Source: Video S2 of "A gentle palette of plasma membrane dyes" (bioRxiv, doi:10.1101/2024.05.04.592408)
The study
The authors make PK Mem dyes, cyanine membrane stains with zwitterionic membrane anchors and an attached triplet-state quencher (cyclooctatetraene), and test them for time-lapse fluorescence imaging in cell lines, primary cells and brain tissue.

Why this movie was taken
It is a long-recording test on a delicate primary cell. A live isolated hippocampal neuron at DIV1 (one day in culture; species not stated in the text available) is stained with PK Mem 555 (20 nM), which labels the plasma membrane. Single panel, one dye, confocal, 561 nm laser at 0.3% power, one image every 2 min. The colour scale appears to run from dark purple (weak signal) to pale yellow (strong signal); it is not explained in the paper. The printed clock (h:min:s) runs from 00:00:00 (frame 1) to 20:44:00 (frame 623); the file may not show every recorded frame. No drug or other treatment is mentioned. Scale bar 10 µm.

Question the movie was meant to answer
Over many hours of repeated imaging, what happens to the shape of the neuron and its processes, and to the strength and location of the dye signal?

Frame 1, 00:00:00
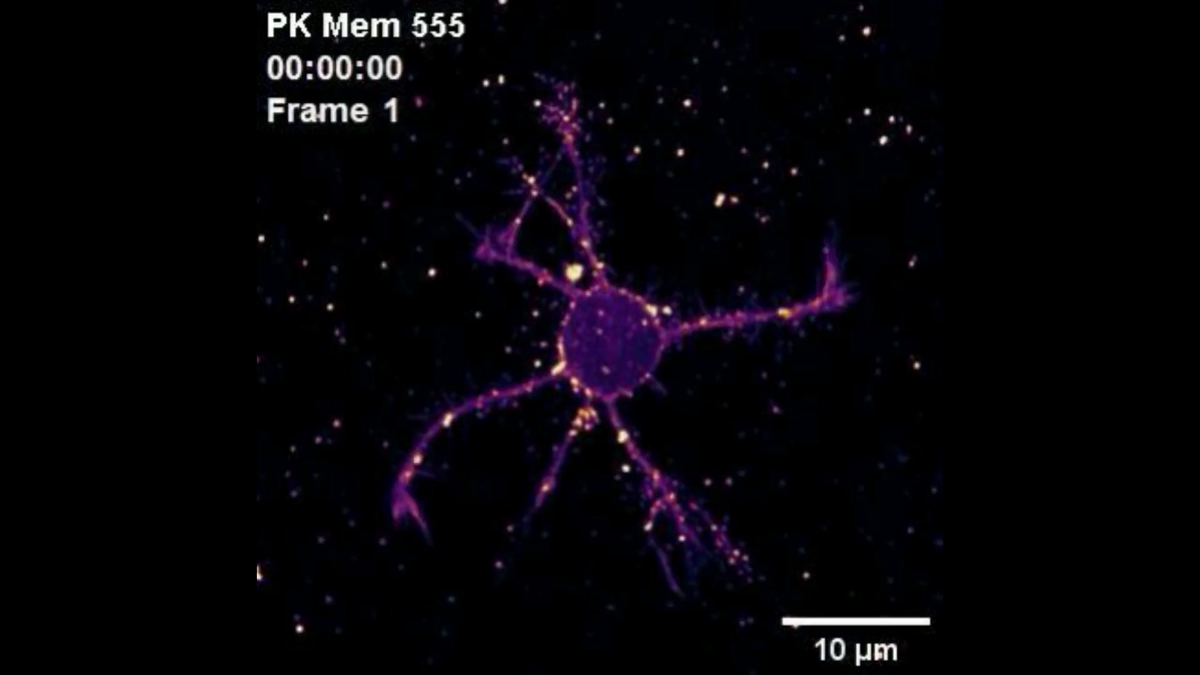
This is a young hippocampal neuron before obvious polarization: a round soma about 7 µm across bears roughly half a dozen short neurites, none clearly dominant in length. In cultured hippocampal neurons, such neurites typically extend and retract in turn until one outgrows the rest and becomes the axon. Actin drives the growth cones and filopodia at their tips, microtubules consolidate the shafts behind, and exocytosis supplies membrane while endocytosis retrieves it.

PK Mem 555 anchors in the plasma membrane, so it outlines the whole surface. The neuron looks healthy: its soma is smooth-edged, its shafts are continuous, and several tips splay into small growth cones with fine filopodia. The even signal across the soma probably comes from a focal plane grazing its lower membrane, so it need not mean dye in the cytoplasm.

Bright puncta dot the soma rim and neurites. They could be endosomes already carrying internalized dye, membrane folds or attached particles; one still image cannot separate these. Similar spots lie off the cell, probably membrane debris or dye aggregates on the substrate.

The recording asks whether this cell can keep remodelling through nearly 21 hours of repeated illumination, which can generate damaging reactive oxygen species, and whether the dye stays at the surface, bleaches or moves inward by endocytosis.

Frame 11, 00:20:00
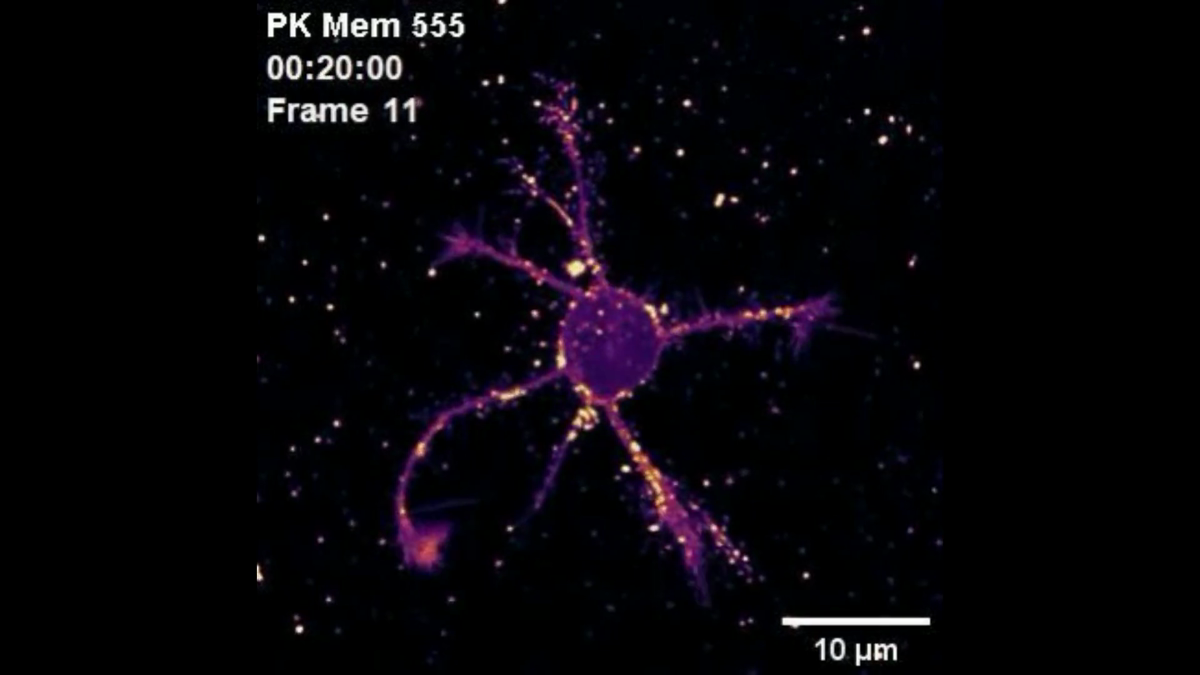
The neuron is actively remodelling, and each neurite behaves independently, as expected before an axon is chosen. The lower-left growth cone repeatedly fans out, narrows and re-spreads, ending a few µm farther out as a compact pad. The upper-left neurite also advances, losing its thin bridge to its neighbour, while the right-hand growth cone swings from side to side without net gain. Probably, actin protrusion and adhesion turn over at each tip.

On the lower-right neurite, a filopodia-bearing swelling appears mid-shaft around 10 min and later lies nearer the tip. It resembles the actin waves known in hippocampal neurons, though actin is unlabelled here.

A bright punctum in the lower-left neurite travels about 4.5 µm toward the soma, whereas off-cell spots stay put. This favours an endosome hauled along microtubules, probably by dynein, although surface-bound material is not excluded. Puncta also become more numerous in the lower-right shaft and over the soma, suggesting dye internalization or a small focus shift. Outline signal shows no obvious loss.

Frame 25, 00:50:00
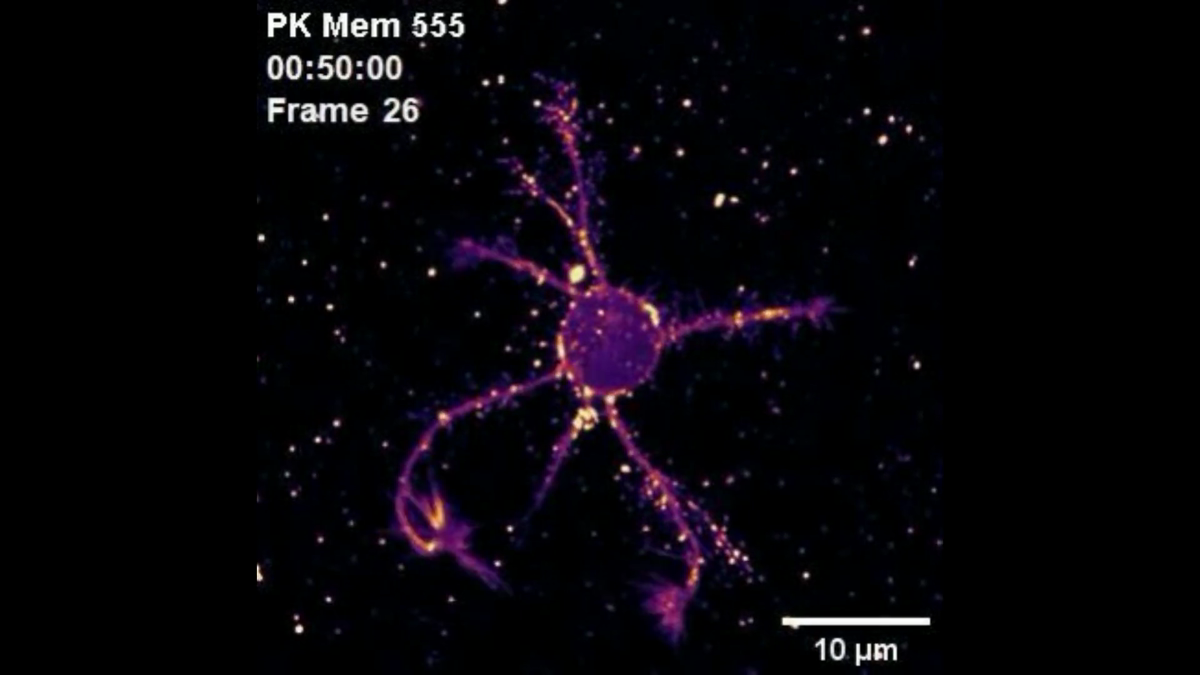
Growth is concentrating in the two lower neurites, and both steer rather than simply lengthen. The lower-right growth cone swings round toward the lower-left side by about 36 min, then re-spreads a few µm farther on, leaving a bend. Its shaft thins as the swelling disappears into the tip, which fits an actin wave delivering material there. The line of puncta along its old heading stays put, so these are probably membrane remnants stuck to the substrate.

The lower-left growth cone narrows to a spike, fans out by 40 min, then gains a slender neck, consistent with microtubules consolidating the shaft behind. By 50 min two bright prongs fold back toward the soma, probably stacked membrane, while filopodia probe ahead. The shaft kinks sharply midway, suggesting tension against an adhesion.

The other neurites show no clear net growth. Bright puncta in the lower-right shaft have thinned out, so their earlier increase was not steady accumulation of internalized dye; outline signal holds.

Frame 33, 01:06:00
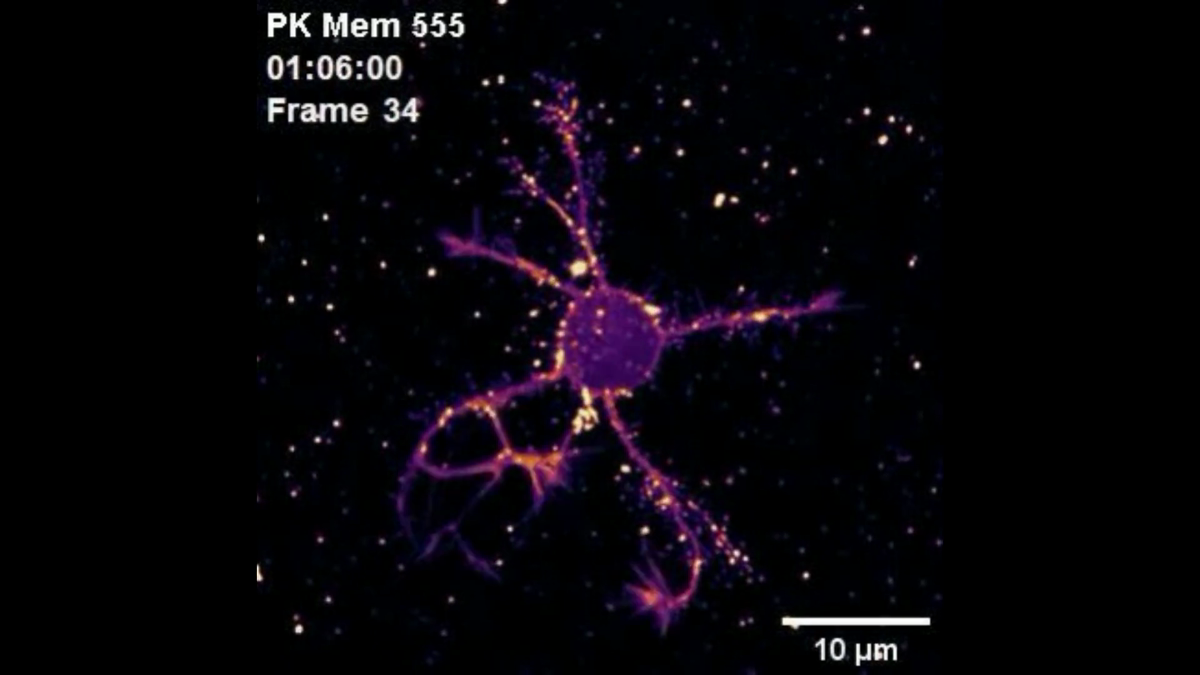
The neuron's lower-left growth cone has met a sister neurite and divided its spread membrane, with one front following the sister back toward the soma. At 52 min the short lower neurite's tip swells slightly, and by 56 min a thin process, probably a filopodium, bridges it to the growth cone. The bridge thickens, and by 60 min two filopodia-bearing fronts are visible. One moves along the bridge to near the base of the short neurite, roughly 7 µm in 14 min. The other stays behind and shrinks to fine strands by 64 min. The moving front is probably using its sister as an adhesive track, though pulling by the contact could contribute. Dye cannot tell adhesion from membrane fusion; adhesion is far likelier.

The shaft is dragged inward, leaving more strands along its old course, probably retraction fibres. This supports the earlier idea of tension against adhesions. By 62 min a cross-link also joins the shaft to the new junction.

The lower-right growth cone keeps curling inward, and the right-hand one extends and loses a long filopodium. Outline signal persists; brightness at the junction probably reflects overlapping membranes.

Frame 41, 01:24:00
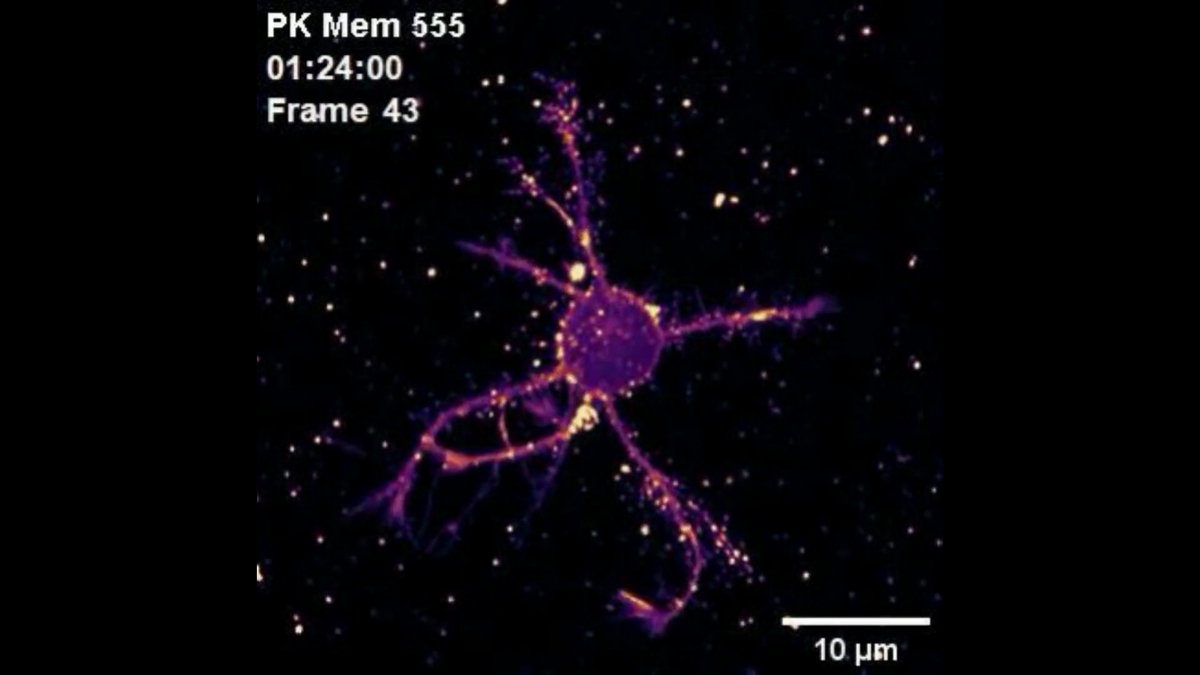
The lower-left neurite now has two active fronts, because its shaft has made a new growth cone while the original tip continues toward the soma. A spread swelling appears on the shaft by 1:12, reaches the outer bend by 1:14 and leaves it as a side branch, about 6 µm long and forked by 1:24. Its outward movement again fits an actin wave, here probably seeding a branch that microtubules may later invade. The branch first points straight outward, then bends along the faint strand marking the shaft's old course, perhaps following residual adhesions.

The original growth cone slides along the sister neurite to its base by 1:16, then loses its spread form. A small fan inside the loop at 1:24 may be its continuation or a new protrusion. The returned arm straightens, suggesting tension, while retraction fibres thin and the strand at the former tip disappears.

The lower-right growth cone repeatedly folds and re-spreads without clear net advance, and the upper-left tip narrows. Outline signal holds.

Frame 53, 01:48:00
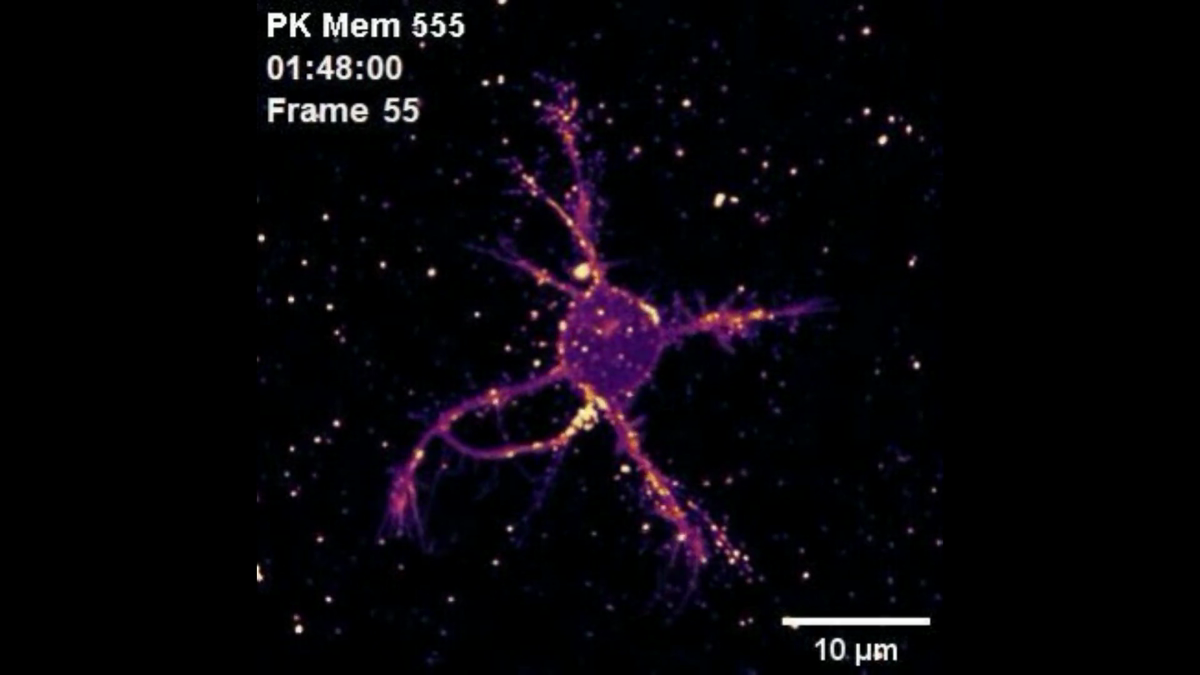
The neuron is sending swellings out along several neurites while their tips draw back together. On the lower-right neurite, a swelling gathers mid-shaft by 1:36 and moves outward. By 1:44 the curled end is straightening and shortening, and by 1:48 a spread growth cone sits at the old bend, with only faint filaments beyond. Another swelling, fringed with filopodia, appears at the base of the right neurite by 1:44 and reaches mid-shaft by 1:48, as that neurite's tip slips back about 1 µm. This is how actin waves behave in other young neurons: neurites retract as a wave forms at the soma (PMC13538037), and a growth cone pulls back to meet the incoming wave (PMC5741660). Actin is unlabelled here, so the identity stays a guess.

The lower-left side branch survives, its growth cone turning downward through cycles of fanning and narrowing with little net gain. Its loop simplifies: the inner fan disappears by 1:32, the returned arm thins into a smooth arc, and the cross-link largely disappears by 1:48, although contact with the sister neurite persists.

No axon candidate dominates. Puncta over the soma look more distinct late on, from internalization or a focus shift, while outline signal holds.

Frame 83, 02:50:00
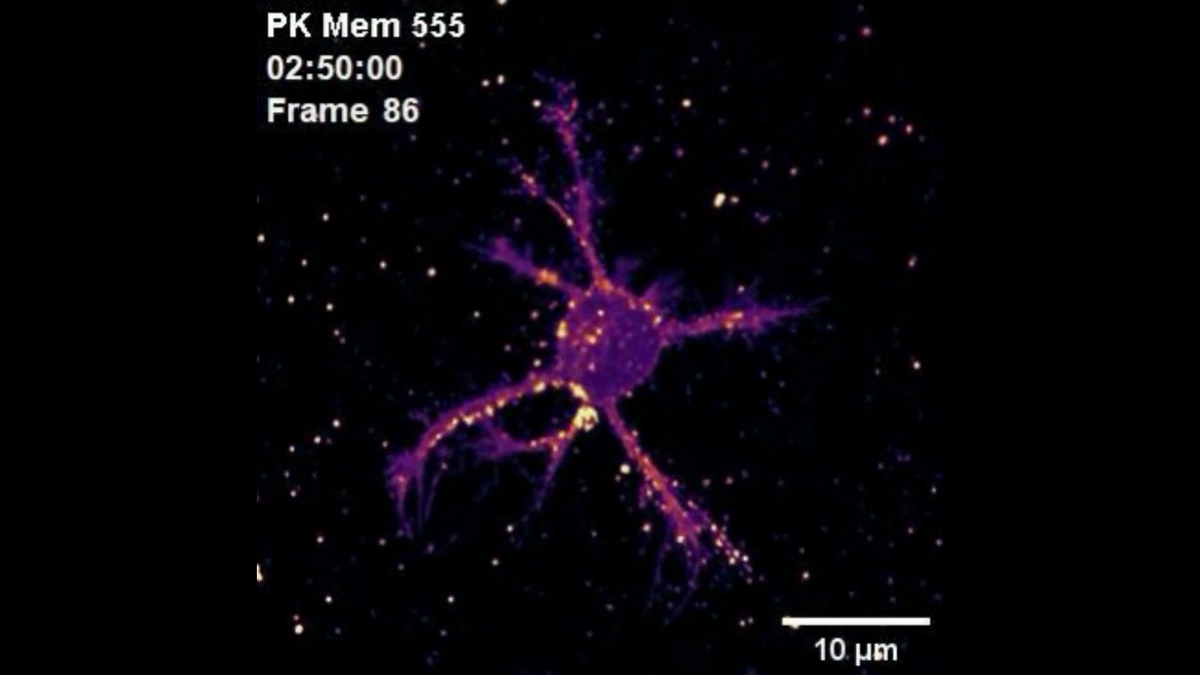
The neuron keeps its loop closed by an ever thinner arm and takes up a bright body lying beside its upper-left neurite. Between 1:50 and 1:52 a round body about 1 µm across, unmoved in the angle between the two upper neurites since the start, shifts onto the upper-left shaft as that shaft thickens, then rides almost 2 µm outward by 2:34. Probably, the widening neurite caught substrate-bound or adherent membrane, so not all bright cargo need come from endocytosis; the dye cannot show whether the body is inside or on the surface.

The returned arm thins to a fine arc from about 2:08 but still reaches the lower-left shaft, while a filopodia-bearing fan spreads from its middle by 2:50. The lower-left side branch repeatedly narrows outward and re-fans at the bend. The upper-left neurite opens a sustained growth cone, while spikes and small ruffles sprout from the soma's upper-right margin after 2:08. On the right neurite, swelling spreads distally without extending the tip, so such waves do not guarantee growth.

Puncta form beads along the lower-left shaft and group on one side of the soma, consistent with endosomes gathering beside an unlabelled nucleus. Upper neurites and some nearby off-cell spots dim together, favouring focus change or bleaching over neuronal membrane loss.

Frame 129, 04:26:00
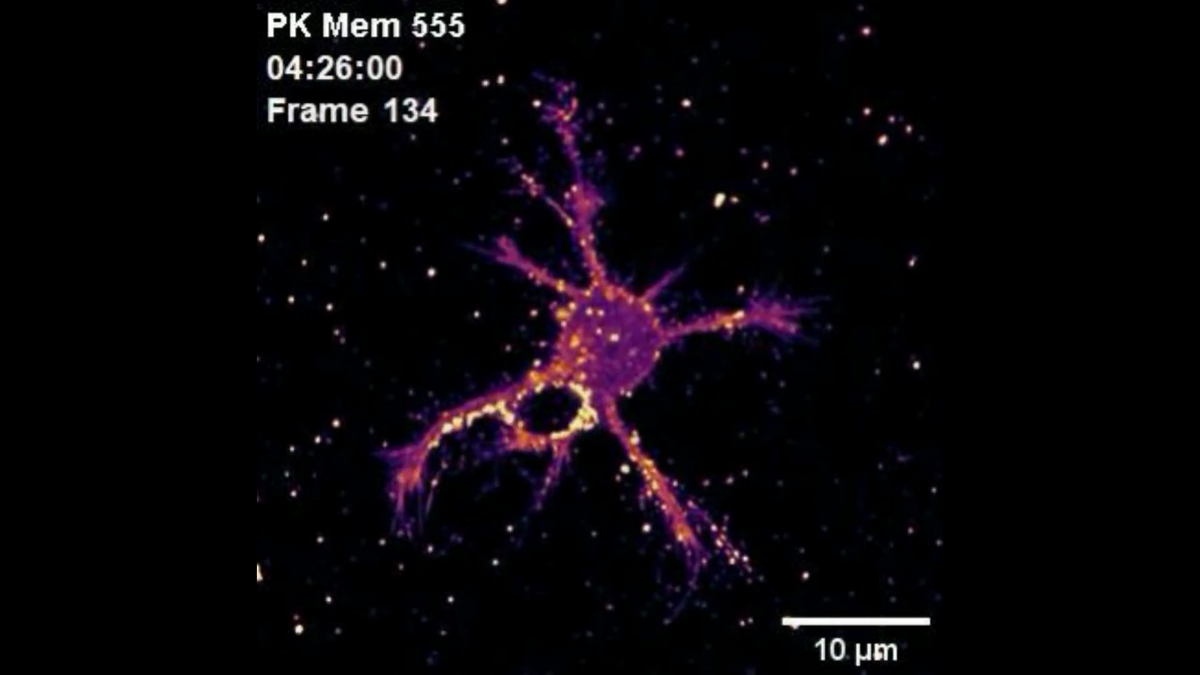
The neuron breaks the contact between its two lower sister neurites and rebuilds it within about twenty minutes. The thin arc joining the short neurite to the lower-left shaft persists to about 3:56, frays at 3:58 and has collapsed by 4:00 into a free, filopodia-bearing fan. By 4:12 a process from that fan reaches the shaft again closer to the soma, and by 4:26 a thicker bridge closes a smaller loop. Probably, tension breaks a weak self-adhesion and actin protrusion restores it.

Bright beads line the loop's inner margins and become denser at the new bridge. This edge position suggests membrane folds or surface-bound material as well as endosomes. The bright body that the upper-left neurite had taken up moves back about 2 µm to the soma between 3:10 and 3:22. It is no longer distinct soon afterward, and a bright cluster appears at the same junction from 4:20. The slow shift fits intermittent inward transport or surface flow.

The soma's upper-right ruffles shrink, and one spike about 3 µm long stands there at 4:26. Other growth cones reshape without clear net advance. Cell and off-cell signals dip and recover together, so the earlier dimming was mainly focus change, not bleaching.

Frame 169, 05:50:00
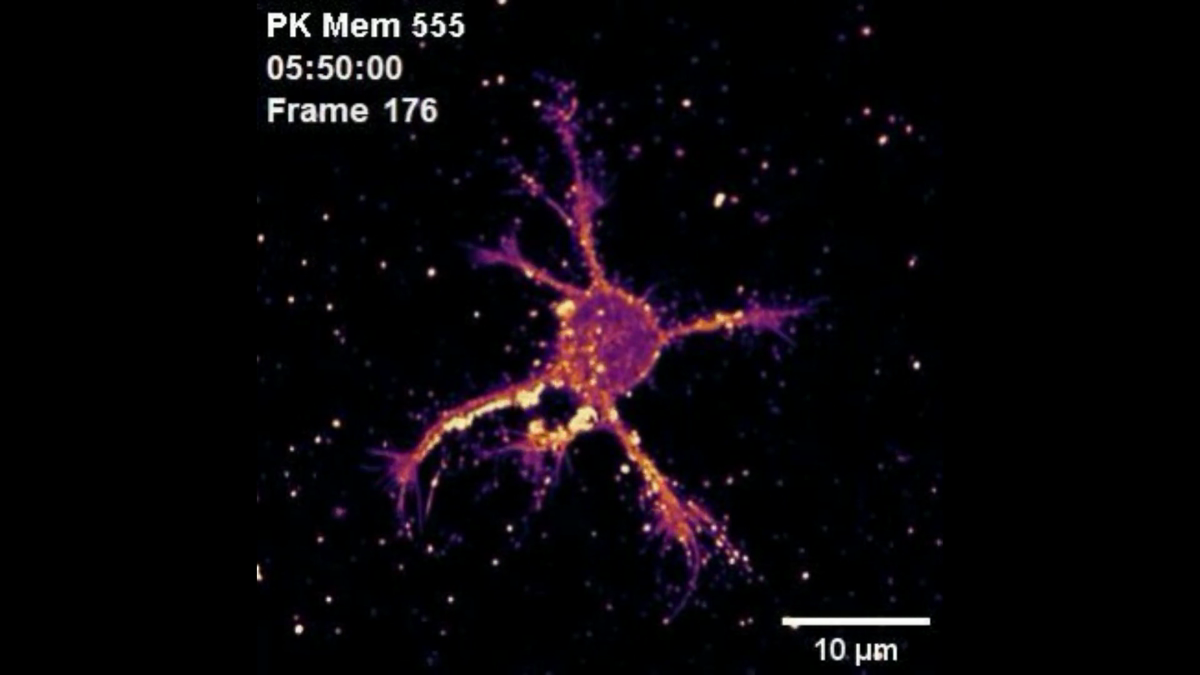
The neuron holds its self-contact for about an hour, then lets it thin and break. The loop contracts as its bridge to the lower-left shaft becomes a narrow, beaded strand by about 4:50. The strand parts by about 5:42, leaving the short neurite's arm free again, with filopodia reaching back toward the shaft. Another tension-driven failure of a weak adhesion probably explains this.

Bright membrane meanwhile coalesces: beads become thick clumps along the shaft's concave edge and at the short neurite's base, and the cluster where the upper-left neurite meets the soma, already faintly present at 4:26, becomes a bright body by 4:34. Off-cell spots stay similar, so focus alone is unlikely. Slack membrane folding inward or surface debris swept together would fit these edge positions; clustered endosomes remain possible.

The soma's upper-right spike has withdrawn by about 5:08, leaving only fine filopodia, so it did not become a neurite. The lower-right growth cone re-fans at its bend, but no neurite gains clear length. The outline signal persists.

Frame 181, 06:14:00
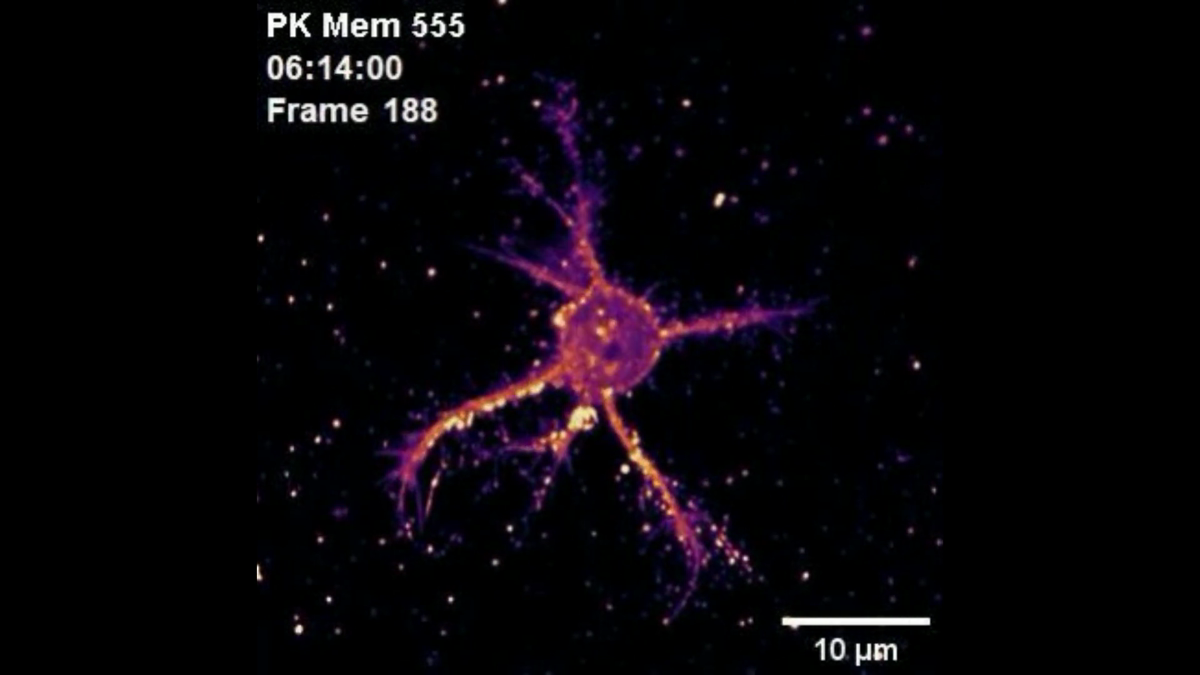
The neuron does not rebuild its self-contact this time. The short neurite's arm briefly spreads a broad fan by 5:54, but this narrows within minutes and thins by 6:14, leaving the loop open. Without the opposing attachment, the arm probably slackened and withdrew. Its bright membrane shrinks back to a compact clump at the base, consistent with material drawn inward along the arm.

The upper-left neurite's tip fan gives way to thin spikes, while a thin veil appears by 6:10 in the angle between its base and the neighbouring neurite. Actin protrusion has probably shifted to the base, although lateral spreading of the fan could contribute. The right growth cone narrows too; no neurite clearly lengthens.

Large puncta rearrange within the soma outline between 5:54 and 6:10, which favours mobile endosomes or lysosomes carrying internalized dye. Their fading at 6:14, like the dimmer clumps along the lower-left shaft, may be partly focus because some off-cell spots dim too. The outline remains clear.

